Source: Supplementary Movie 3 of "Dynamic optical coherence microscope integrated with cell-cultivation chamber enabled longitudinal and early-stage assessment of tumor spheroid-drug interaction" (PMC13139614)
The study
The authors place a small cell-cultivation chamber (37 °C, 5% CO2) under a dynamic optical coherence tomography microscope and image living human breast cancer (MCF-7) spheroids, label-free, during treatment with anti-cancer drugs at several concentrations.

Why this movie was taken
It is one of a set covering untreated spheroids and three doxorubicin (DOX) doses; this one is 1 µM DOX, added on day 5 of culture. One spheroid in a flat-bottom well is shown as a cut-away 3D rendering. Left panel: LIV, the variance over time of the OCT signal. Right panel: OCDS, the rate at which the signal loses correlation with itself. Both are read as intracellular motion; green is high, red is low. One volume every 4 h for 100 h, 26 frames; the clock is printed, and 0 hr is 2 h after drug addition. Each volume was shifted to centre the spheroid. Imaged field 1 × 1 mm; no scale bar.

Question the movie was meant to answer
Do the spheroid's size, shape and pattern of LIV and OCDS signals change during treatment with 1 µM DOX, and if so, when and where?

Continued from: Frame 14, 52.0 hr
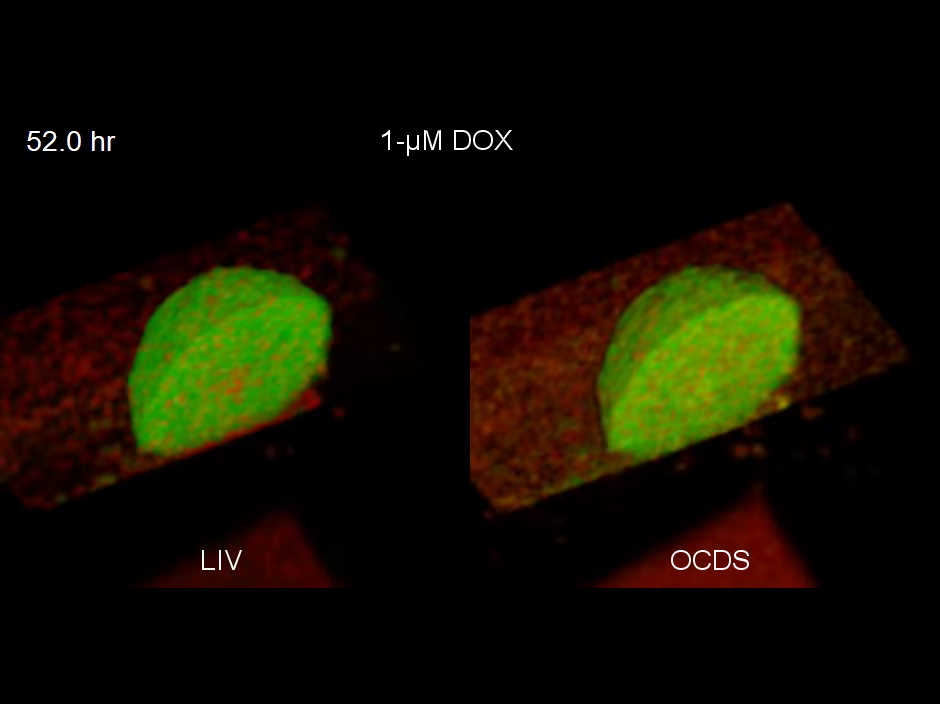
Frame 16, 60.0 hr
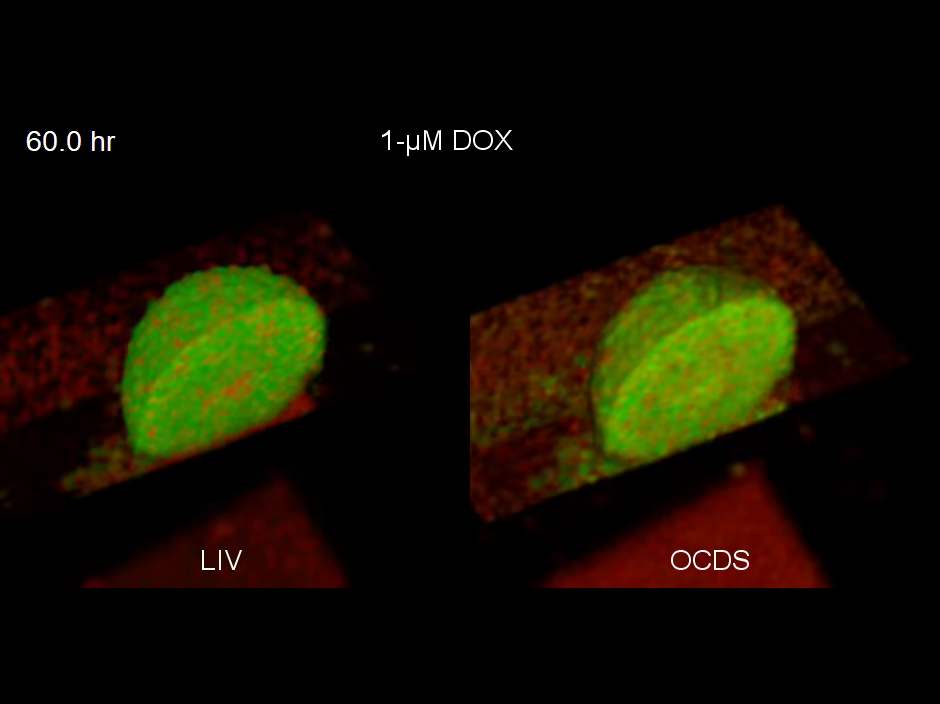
The spheroid's outer cells are changing further about 62 h after dosing, while the mass as a whole holds together. The margin has become more beaded, and low-LIV spots on the outer surface are more numerous. OCDS there is also more uneven, with scattered slow patches, so the slowing first seen at 52 h has persisted. The untreated and 0.1 µM spheroids keep a smooth margin at this age, so culture ageing alone is unlikely to explain it. Individual surface cells are probably rounding up and losing organelle motility as DNA damage takes effect, although most remain active.

Beside the base, a patch of clumps with mixed to high activity, seen before and nearly absent at 52 h, is large again at 56 h and smaller at 60 h. Living cells or fragments detaching from the loosening surface would fit, but similar clumps were here before the margin roughened, and the smooth 0.1 µM spheroid has a patch at least as large. No detachment is seen, so drifting debris, cells left outside the spheroid or the displaced volume remain possible.

The core keeps its speckled low-LIV patch without a matching slow OCDS cluster, and the outline has neither grown nor shrunk. Any cell loss is therefore still small.

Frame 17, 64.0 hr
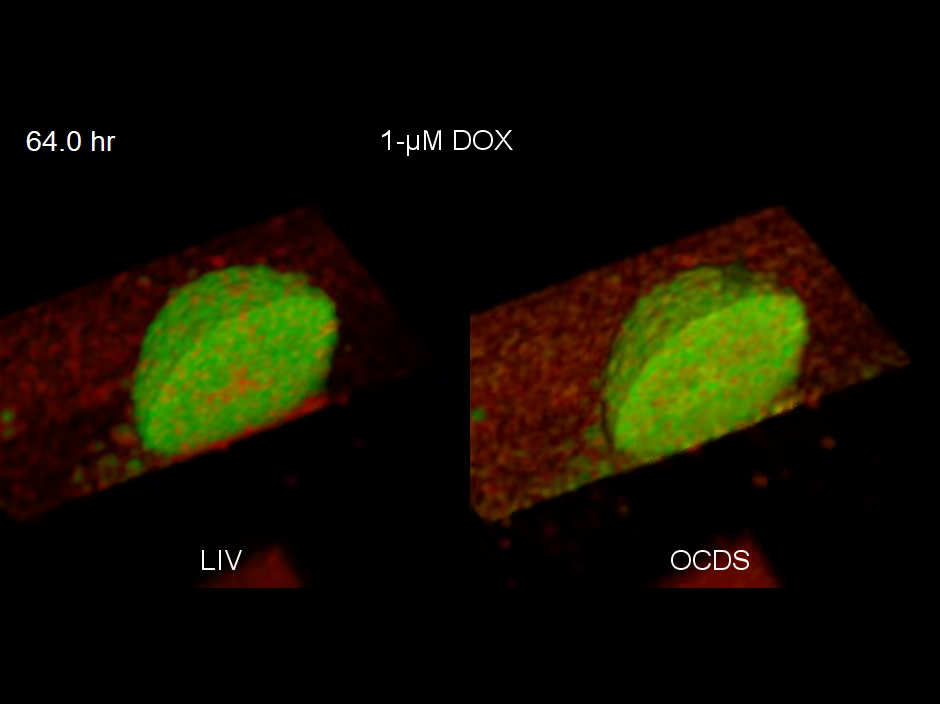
The spheroid's outer layer keeps loosening about 66 h after dosing, while most of its cells stay active. The margin has gone from finely beaded to irregularly lumpy, the roughest so far, and OCDS on the outer surface now breaks into fast and slow patches, extending the unevenness seen since 52 h. As DNA damage takes hold, surface cells are probably rounding up and weakening their contacts at different times, some before they lose organelle motility.

Beside the base, the patch that has come and gone since 28 h now appears as separate rounded clumps, several still high in both measures, with weaker, slower specks scattered farther out. Shed cells at different stages of decline would fit. However, clumps preceded the rough margin here and lie beside the smooth 0.1 µM spheroid too, no detachment is caught, and the imaging volume has shifted again, so they are weak evidence for loosening.

Low LIV still speckles the core without a distinct slow OCDS cluster, whereas the untreated spheroid now has a large, slow core. The outline has moved but not measurably shrunk, so any loss remains superficial.

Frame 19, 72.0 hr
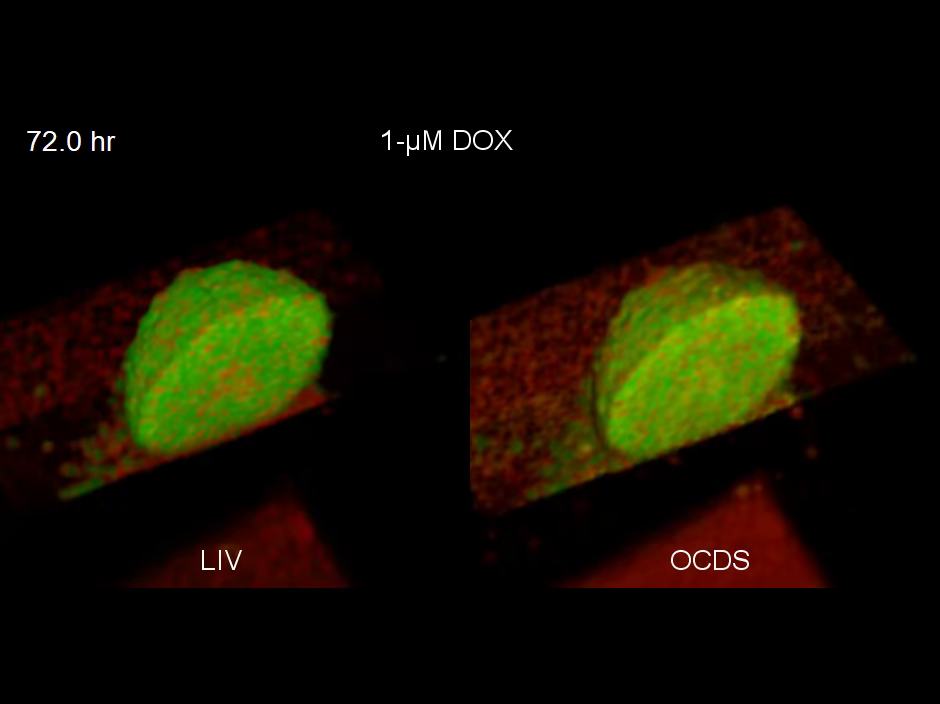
The spheroid's outer cells are now slowing over a substantial part of the surface, about 74 h after dosing. OCDS patches that were scattered at 64 h cover roughly a fifth of the visible surface at 68 h and over a quarter at 72 h, and the rim of the cut face slows too, so surface rendering alone does not explain it. The interior stays fast, and the untreated surface hardly changes. Surface cells are probably losing organelle transport as DNA damage accumulates; in an earlier study, slow OCDS at the periphery of MCF-7 spheroids in 1 µM doxorubicin coincided with dead-cell staining (PMC10858208).

The margin looked smoother at 68 h before becoming bumpy and angular again, so my 64 h claim of progressively lumpier loosening was too strong; roughness persists but fluctuates.

Beside the base, the clumps are a more crowded patch reaching the spheroid's edge, with mixed LIV and mostly intermediate to high OCDS. Detached cells or fragments would fit, but no detachment is seen, and the displaced volume changes how much floor is shown.

On the cut face, low LIV was more dispersed at 68 h and regathered around the centre by 72 h, while OCDS there stays fast. The outline has not shrunk, so p53-driven arrest with limited peripheral death remains plausible.

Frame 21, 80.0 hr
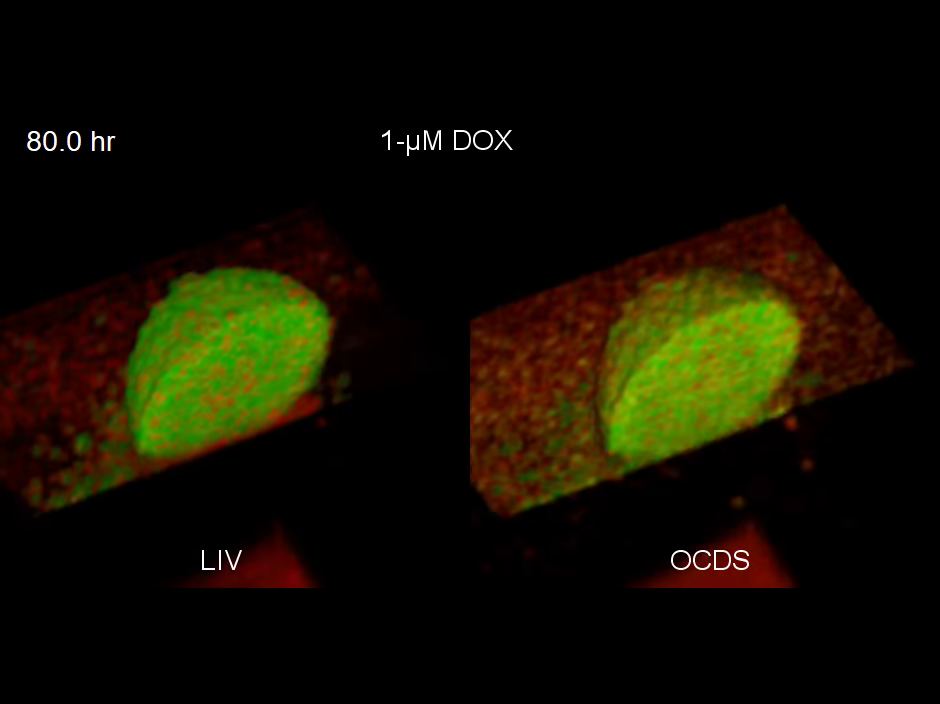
The spheroid's slow layer keeps widening over its surface about 82 h after dosing: OCDS is now low on about half of the visible outer surface, up from over a quarter at 72 h, while the interior stays fast. Outer cells are probably losing organelle transport as damage accumulates, although slow is not the same as dead, and surface LIV falls much less. Neither the untreated nor the 0.1 µM spheroid shows this.

The distinct weak centre fades as a spatial feature. Low LIV, gathered around the core at 72 h, is scattered across the cut face at 76 and 80 h, while OCDS stays mostly high there. Weakly fluctuating cells or remains now seem mixed among active neighbours, perhaps because DNA-damaged cells decline individually rather than by depth. A similar dispersal at 68 h reversed, so this may not last.

Beside the base, more separate rounded clumps lie on the floor, several high in LIV and farther from the spheroid than before. This could be continued shedding of cells or fragments, some still active, but no detachment is seen and the displaced volume exposes more floor.

The margin is bumpy with a small shoulder near the top, and the width is unchanged within error. Most cells remain cohesive, so there is still no bulk collapse.

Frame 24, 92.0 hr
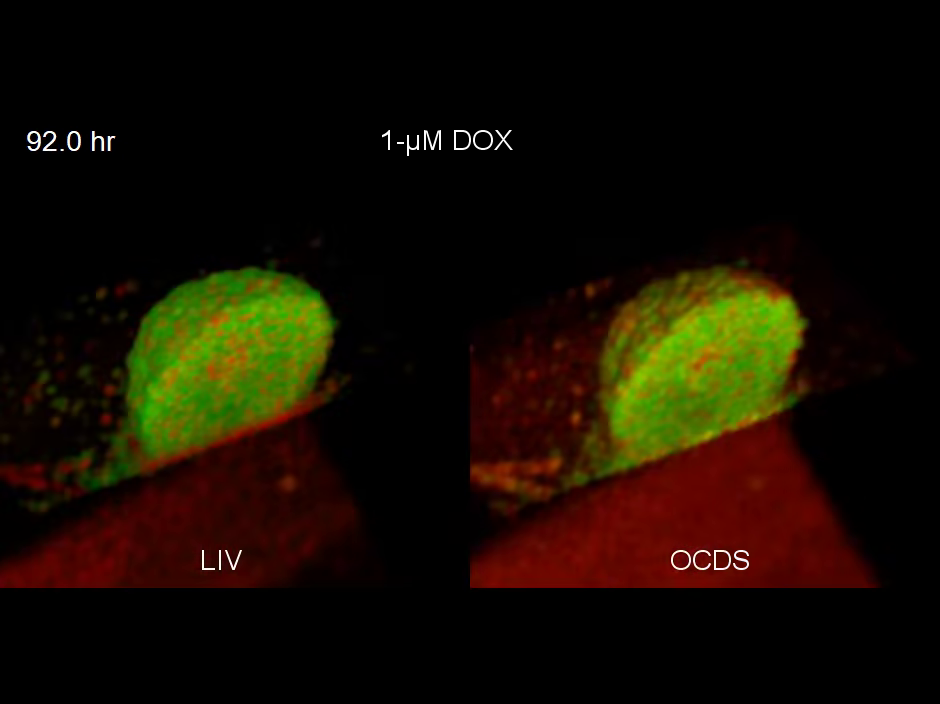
The spheroid's surface slowing levels off and then resumes about 94 h after dosing: slow OCDS still covers about half the visible outer surface at 84 and 88 h, and somewhat more at 92 h. Individual damaged cells are probably losing organelle motility there, while the margin stays bumpy.

Inside, low-LIV spots have spread well beyond the centre, more than in the untreated spheroid of the same age, so weak fluctuation is becoming an interior-wide trait. At 92 h a low-LIV patch gathers with a small slow OCDS cluster, but it lies nearer the top than the earlier core and the imaging volume is clearly displaced. It may be a different depth coming into the cut rather than the old centre returning. Cells or their remains there move weakly and slowly, as poor supply or drug damage could cause.

Many separate specks and clumps now surround the base, mixed in LIV and often slow in OCDS; dying shed cells or debris would fit, but the shifted volume changes which floor layer is shown and no detachment is seen. The spheroid has not clearly shrunk and most of its inner mass stays cohesive and active, so arrest with peripheral damage fits better than bulk death.

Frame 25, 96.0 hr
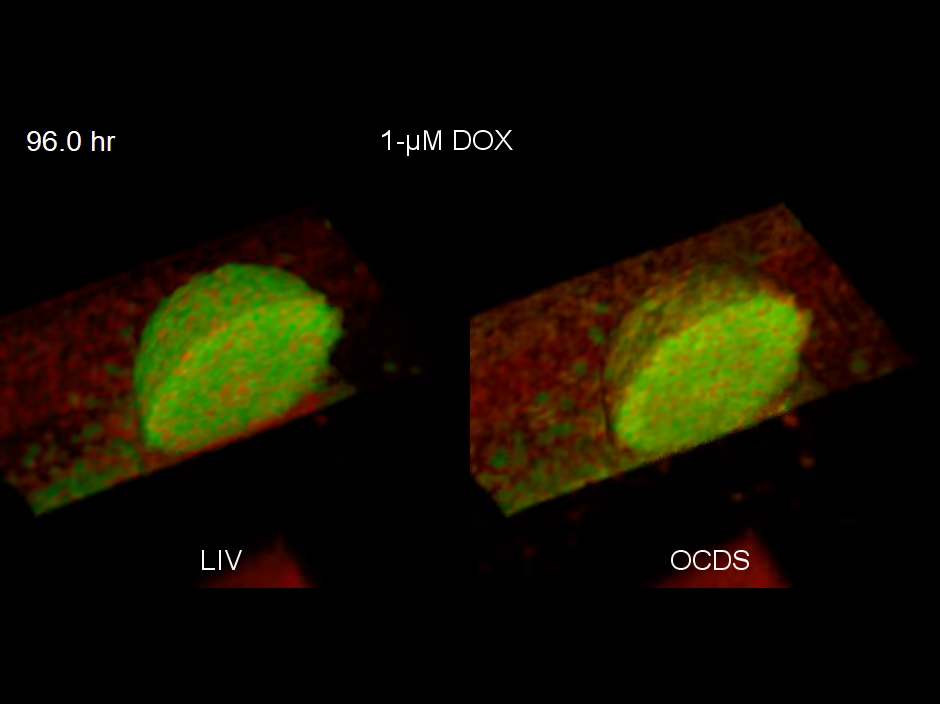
The spheroid remains cohesive about 98 h after dosing, but slow OCDS now covers most of its visible outer surface, while the cut face inside stays mostly fast. The rim is therefore where motion has slowed most, as expected if drug-damaged outer cells are losing organelle transport or dying there.

The patch seen nearer the top at 92 h has dispersed. Low-LIV spots are spread across the cut face, and the small slow OCDS cluster has dissolved into fine mottle, so that cluster was not a lasting core decline. Weakly moving cells or remains are probably mixed among active neighbours, although the imaging volume has shifted sharply and may sample a different part of the interior.

The cut margin is more jagged on the side away from the crowded floor patch, with a small protrusion above an indentation. Drug-damaged surface cells losing adhesion could produce this, but it is a single step.

Separate rounded clumps on the floor are now mostly high in OCDS, so the dying-cell reading I gave them at 92 h is weakened; some may be living loose cells. The displaced volume exposes more floor and apparently trims the base, so neither new shedding nor shrinkage can be inferred.

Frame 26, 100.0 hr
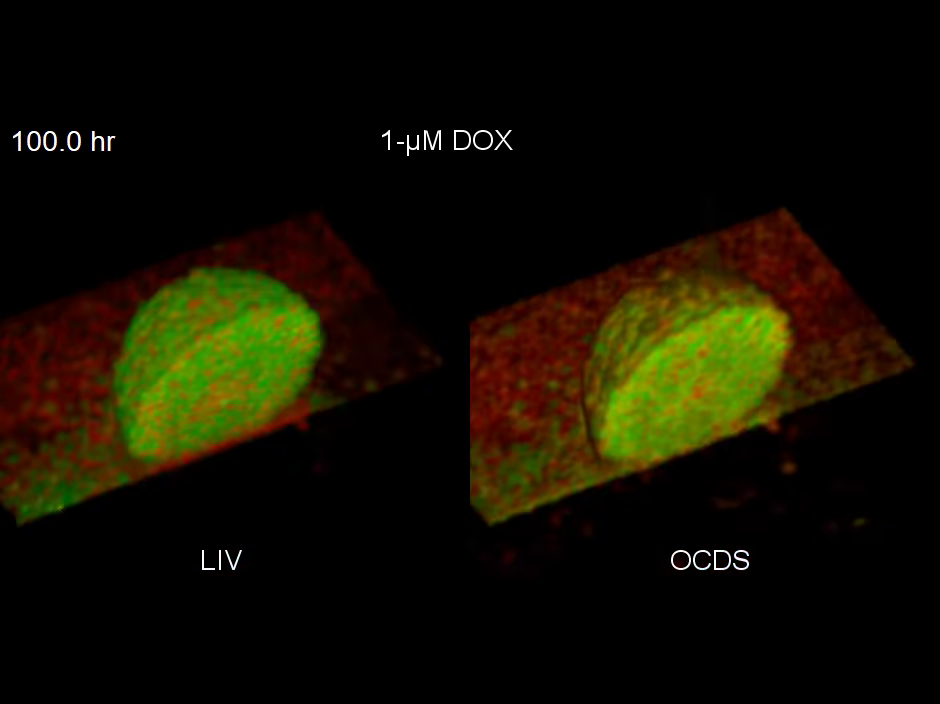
The spheroid ends the recording, about 102 h after dosing, cohesive but with a slow outer layer over a still active interior, so 1 µM doxorubicin has not broken it up. OCDS is low on roughly three quarters of the visible surface and along much of the cut rim. This slowing built up after 48 h and is absent in the untreated spheroid, so ageing alone is an unlikely cause; dying or damaged outer cells fit best. The jagged edge and protrusion I linked to lost adhesion at 96 h are gone, so they were not lasting cell loss.

Low LIV mottles much of the cut face and has loosely regathered near the core, where slow OCDS spots are the most numerous since 12 h. This may be a late central decline, but it is one step. The untreated spheroid by now has a large slow core.

The active patch beside the base is at its broadest, although its clumps are less separate; shedding remains unproven.

The spheroid is about a tenth wider than at 0 h, all of it gained by 36 h, whereas the untreated one has widened by about a third. Arrest probably dominates: doxorubicin shifts the cycle and induces senescence in MCF-7 cells (PMC5439126).

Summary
The MCF-7 spheroid is a cohesive, avascular cell mass supplied by diffusion. Its living cells move organelles using ATP; LIV reports how strongly the resulting signal fluctuates, OCDS how quickly it decorrelates. Doxorubicin damages DNA and, in p53-competent cells, often causes arrest rather than rapid death.

At 0 h the spheroid was smooth and active around a compact centre low in both measures. Slow OCDS there flickered through 36 h; the fade by 4 h also occurred without drug. The spheroid grew until about 36 h, then stopped. Its surface gained low-LIV spots from about 44 h, and the margin was beaded by 60 h, roughest at 64 h and uneven afterwards. OCDS on the outer surface began to fall at about 52 h and was low on over a quarter of it by 72 h, half by 80 h and about three quarters by 100 h, while the interior stayed mostly fast. Low-LIV spots spread through the interior, most clearly after 80 h. Clumps beside the base came and went from 28 h, but no detachment was seen. The mass never collapsed.

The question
Yes, in stages. Size: the outline widens by about 12% between 0 and 36 h, then stays level to 100 h, whereas the untreated spheroid of the same set widens by about 36% over 100 h and keeps growing. Shape: a cohesive dome throughout, but the smooth margin becomes bumpy from 44–48 h; the untreated and 0.1 µM margins stay smooth. LIV: from uniformly high around a compact low centre to widespread mottling, stronger than untreated only late. OCDS: the distinct slow core is gone by 40 h, apart from small clusters at 92 and 100 h, while the untreated core becomes large and slow; the outer surface slows progressively from about 52 h and the interior stays mostly fast. These differences suggest a drug effect, but each condition is one spheroid here, and displaced volumes blur single steps.

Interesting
First, the surface slows while the interior stays fast. The cut rim slows too, so surface rendering is not the whole cause. Earlier work found slow OCDS matching dead cells at the periphery of 1 µM doxorubicin spheroids (PMC10858208). Uneven drug supply is one guess, but doxorubicin reached almost the full depth of 300–400 µm ovarian cancer spheroids (PMC6572593), so greater cycling of outer cells may matter more. Confidence in the slowing is high, in its cause low. Depth-resolved OCDS with doxorubicin fluorescence, γH2AX, Ki-67 and viability staining would test it.

Second, the treated spheroid loses its slow core while the untreated one enlarges its own. Arrested growth may keep the centre better supplied; loosened debris or noise could also raise OCDS where LIV is low. Confidence in the difference is moderate to high, in the cause low. Hypoxia and viability staining of matched sections, with signal-to-noise controls, would test it.

Third, clumps beside the base, several active, could be living cells leaving as adhesion weakens. However, they preceded the rough margin and also lie beside the smooth 0.1 µM spheroid, so shedding is a low-confidence guess. Faster imaging with a fixed field, viability dyes and regrowth of collected cells would test it.

